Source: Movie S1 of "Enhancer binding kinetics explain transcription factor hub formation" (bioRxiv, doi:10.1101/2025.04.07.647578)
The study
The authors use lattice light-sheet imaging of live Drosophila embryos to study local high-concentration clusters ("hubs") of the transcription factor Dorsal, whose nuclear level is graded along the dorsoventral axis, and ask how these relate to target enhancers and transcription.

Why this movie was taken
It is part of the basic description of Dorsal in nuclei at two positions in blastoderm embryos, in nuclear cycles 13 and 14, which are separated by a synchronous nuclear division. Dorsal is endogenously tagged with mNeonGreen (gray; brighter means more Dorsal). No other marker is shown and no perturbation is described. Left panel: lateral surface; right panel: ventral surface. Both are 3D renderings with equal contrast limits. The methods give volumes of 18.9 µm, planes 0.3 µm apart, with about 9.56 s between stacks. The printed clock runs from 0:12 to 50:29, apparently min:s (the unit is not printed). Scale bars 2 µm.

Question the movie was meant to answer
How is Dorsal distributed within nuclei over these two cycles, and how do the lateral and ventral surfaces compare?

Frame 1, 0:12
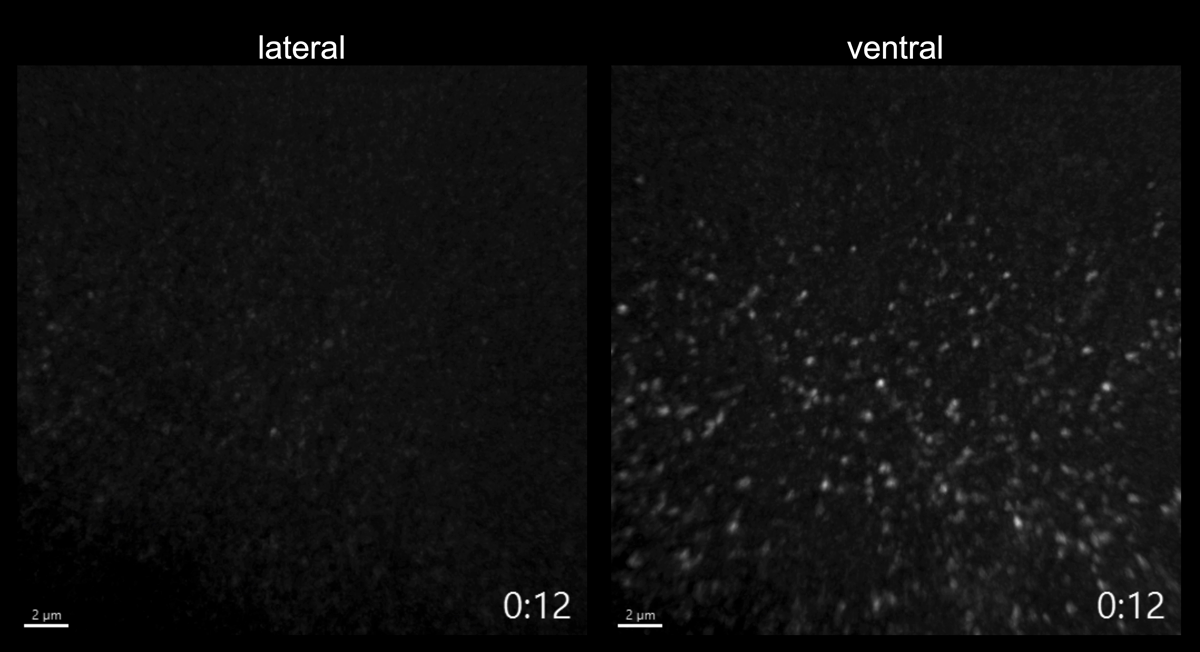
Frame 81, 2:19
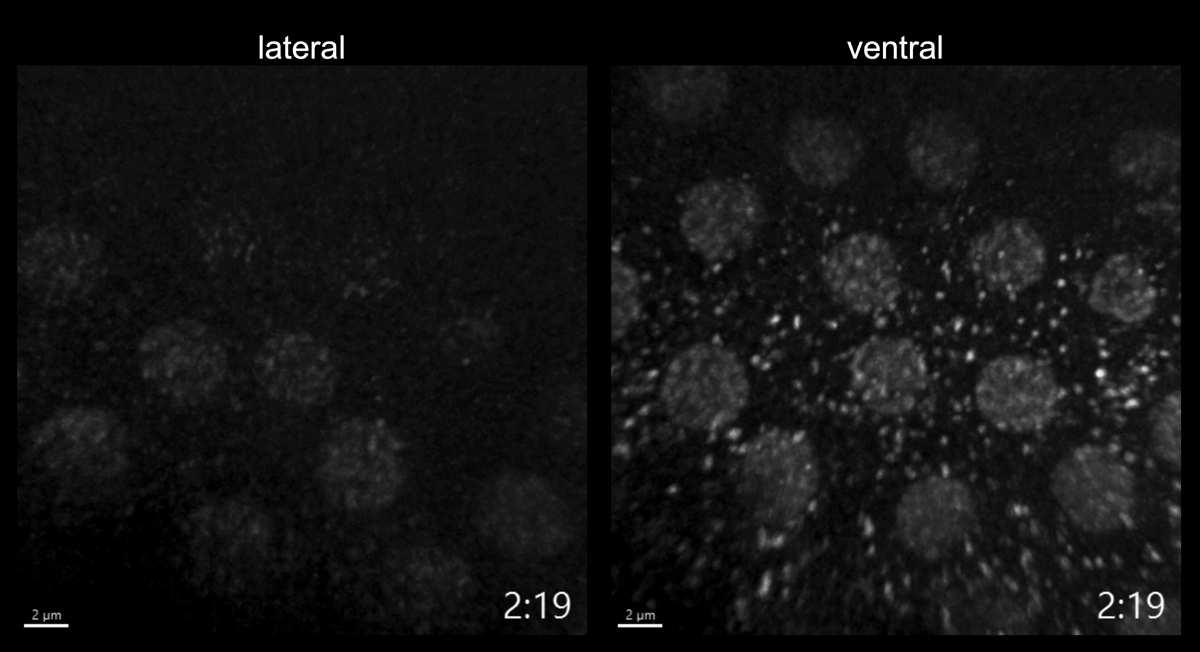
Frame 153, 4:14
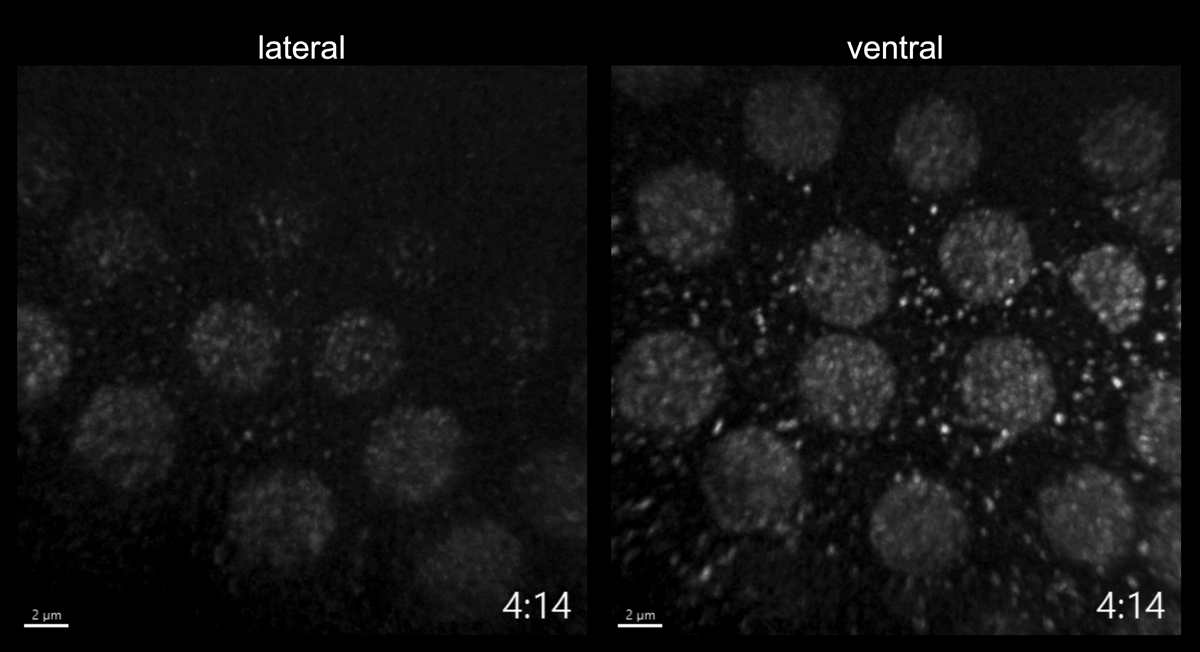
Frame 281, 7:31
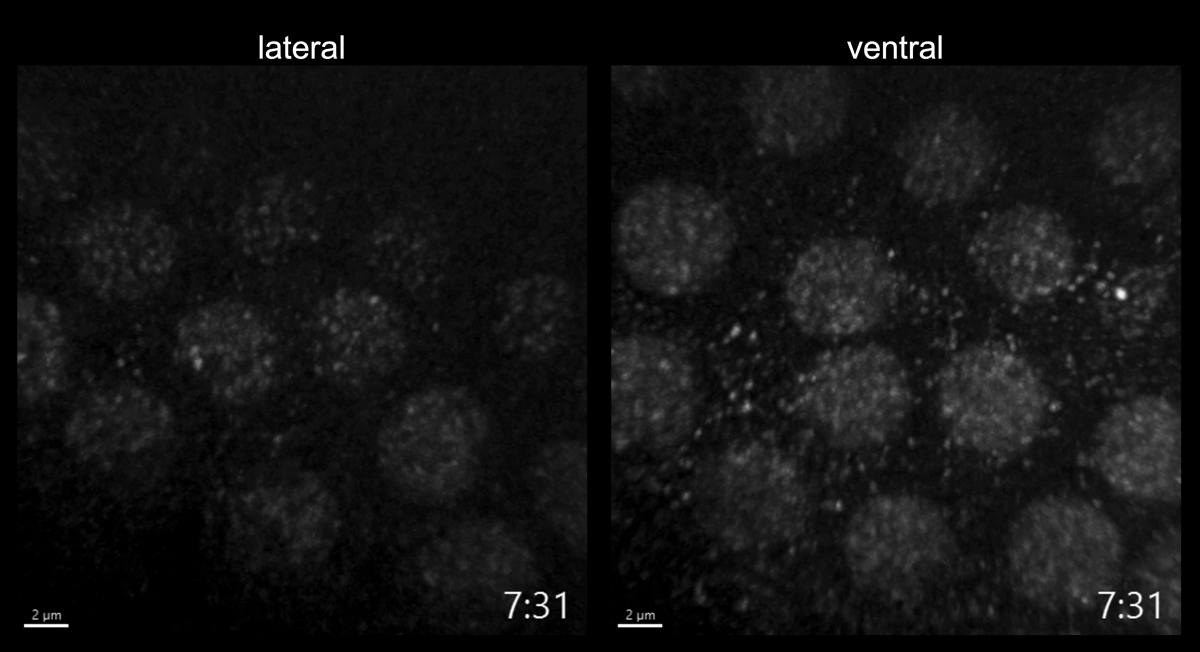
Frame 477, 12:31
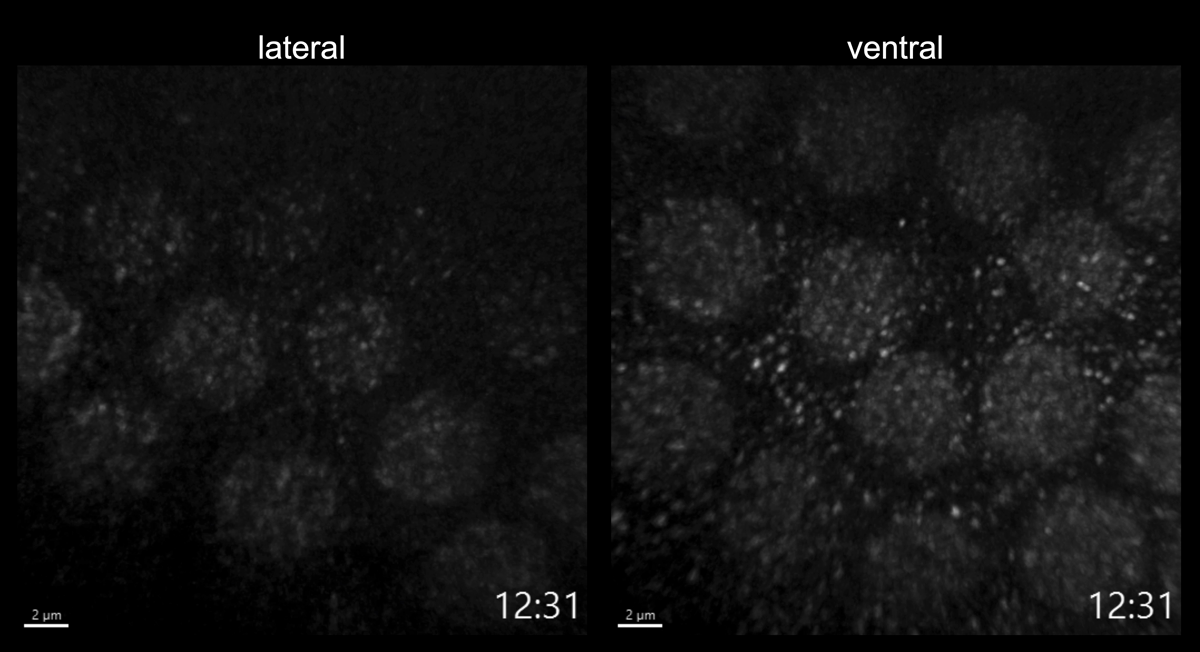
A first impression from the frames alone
Bright cytoplasmic Dorsal puncta are abundant ventrally and nearly absent laterally. Seen: at equal contrast limits the ventral panel has many bright puncta at every stage, while the lateral panel has only rare faint ones, including during its own mitosis (about 15:59 to 18:53). Known: Toll is activated ventrally, and its signalling is thought to involve membrane and endocytic complexes. Inference: the puncta could be Dorsal held at active Toll complexes or endosomes, which would make them a cytoplasmic readout of signalling. An embryo-to-embryo difference, a different imaged depth or yolk-side autofluorescence remain possible, because the panels are probably separate embryos.

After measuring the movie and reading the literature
Bright Dorsal dots in one ventral embryo's cytoplasm
In the one ventral view of a fly embryo compared here, the gene-regulating protein Dorsal forms many bright dots outside the nuclei that last through nuclear division, while the one matched lateral view has fewer and much fainter dots; what the dots are is untested.

The cause of these dots cannot be tested here: there is no membrane, endosome or Toll marker, no Toll perturbation and no untagged control, and the comparison is one ventral field against one lateral field, apparently separate embryos. The one indirect test, alignment with boundaries between nuclei, was mostly negative.

Dorsal enters ventral nuclei when the receptor Toll is active. The paper studies its nuclear hubs, but its first movie also shows bright Dorsal-mNeonGreen dots outside ventral nuclei. These are real. In nc13 mitosis, when no interphase nuclei can confuse the count, the lateral field (15 frames) has 0.5 dots per 100 square microns above a mid threshold and the ventral field (16 frames) 38; the brightest ventral dots have 5.7 times the contrast while background differs 1.5-fold. The opening mitosis and three masked interphase comparisons agree. Most ventral dots recur between sampled frames, well above chance.

'Nearly absent' laterally is too strong. Faint lateral dots also recur. Rescaled for lower lateral Dorsal, the mitotic gap falls to about three-fold near the noise limit, and one interphase comparison gives only a 2.4-fold contrast ratio, close to simple scaling with Dorsal level. Movie S2, of the lateral transition point, has clear dots in late nc14 and some detections in mitosis, at unknown contrast.

Depth is a real concern: dots vary strongly across the ventral field and are scarcer in the deepest planes of the ventral Movie S3, though not denser at the surface than at mid-nuclear level. Against a pure depth effect, both panels include off-embryo corners, and single slices at nuclear level show the same nc13 contrast.

By eye the dots line boundaries between nuclei, but only 2 of 13 frames exceeded expectation, uncorrected. Toll-linked membrane complexes or endosomes remain the most plausible reading by prior knowledge, with Dorsal aggregates that simply follow Dorsal level close behind.

The source shows the dots in Fig 1C and Fig S1C but the passages read do not discuss them. The nearest paper opened, PMC12947891, describes slow Dorsal clusters in nuclei; the cytoplasmic location and mitotic persistence are what remains new. Open-access searches found no report of such dots, but older work on Toll endocytosis, known to me from memory only, was not retrieved.

Decisive tests: depth-matched counts against dorsoventral angle in many embryos, co-imaging with Toll, Pelle and Rab5, and Toll gain and loss of function with untagged controls.

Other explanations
1. Dorsal aggregates or tag-related bodies that scale with local Dorsal, not Toll-linked: about 30%. For: nuclear Dorsal is about 2.2-fold higher in this ventral field and the interphase spot-contrast ratio can be as low as 2.4, close to simple scaling; puncta appear in lateral nc14. Against: mitotic spot contrast differs 5.7-fold but background only 1.5-fold.
2. Embryo-to-embryo difference in expression, health or brightness: about 17%. For: one field per panel, apparently separate embryos (nc13 mitosis about 16-19 min lateral, 22-26 min ventral). Against: S3, Fig 1C and Fig S1C also show ventral puncta, but may share embryos.
3. Different depth or position sampled: about 8%. For: puncta vary strongly over the ventral field (2 to 76 per frame per 60-px band) and are scarcer deep in S3. Against: both panels include off-embryo dark corners, so both include cortex; Fig 1C slices at nuclear level agree.
4. Autofluorescent yolk or vesicles: about 7%. For: no untagged control exists. Against: puncta are scarcer in the deepest S3 planes, and scarce laterally with stated constant laser power.

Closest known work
Nearest opened: PMC12947891 (passages only). Same: Dorsal-mNeonGreen in live blastoderm embryos, clusters not bound to DNA, compared along the DV axis. Different: those clusters are nuclear and appear above a nuclear concentration threshold. Left as new: the cytoplasmic location, persistence without nuclei, and the ventral-lateral difference in this pair of fields.
PMC13651869 (opened, a check, passages only): published version of the source; nuclear hubs only. PMC12026892 (not opened): version 1 of the preprint.
PMC11330768 (opened, a check, passages only): review of Dorsal nuclear control by Toll, Tube, Pelle and Cactus; no Dorsal puncta in the passages returned.
PMC11993255 (opened, a check, passages only): optogenetic Dorsal; puncta there are MS2 spots.
From memory only, not returned by searches 21-23, 27, 32, 33: Toll endocytosis shaping the Dorsal gradient, and ventral membrane recruitment of Tube and Pelle. If these already show Dorsal itself in puncta, novelty falls.

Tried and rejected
Whole-panel counts mixed nuclear hubs with puncta; replaced by nuclei-free windows and masked interphase frames. Boundary test: the first version missed a nucleus (6 of 13 frames at p<0.05); the corrected version reached p<0.05 in 2 of 13, so furrow association is not established. The first S3/S2 script returned nothing and was rerun on smaller images. S3 counts mask the hub labels and use one fixed threshold, so weak nuclear spots may remain. S2 was not used for a quantitative DV gradient: counts include nuclear spots, contrast is unmatched and frame 1057 is anomalously bright. S7, S9, S12 have masked cytoplasm.

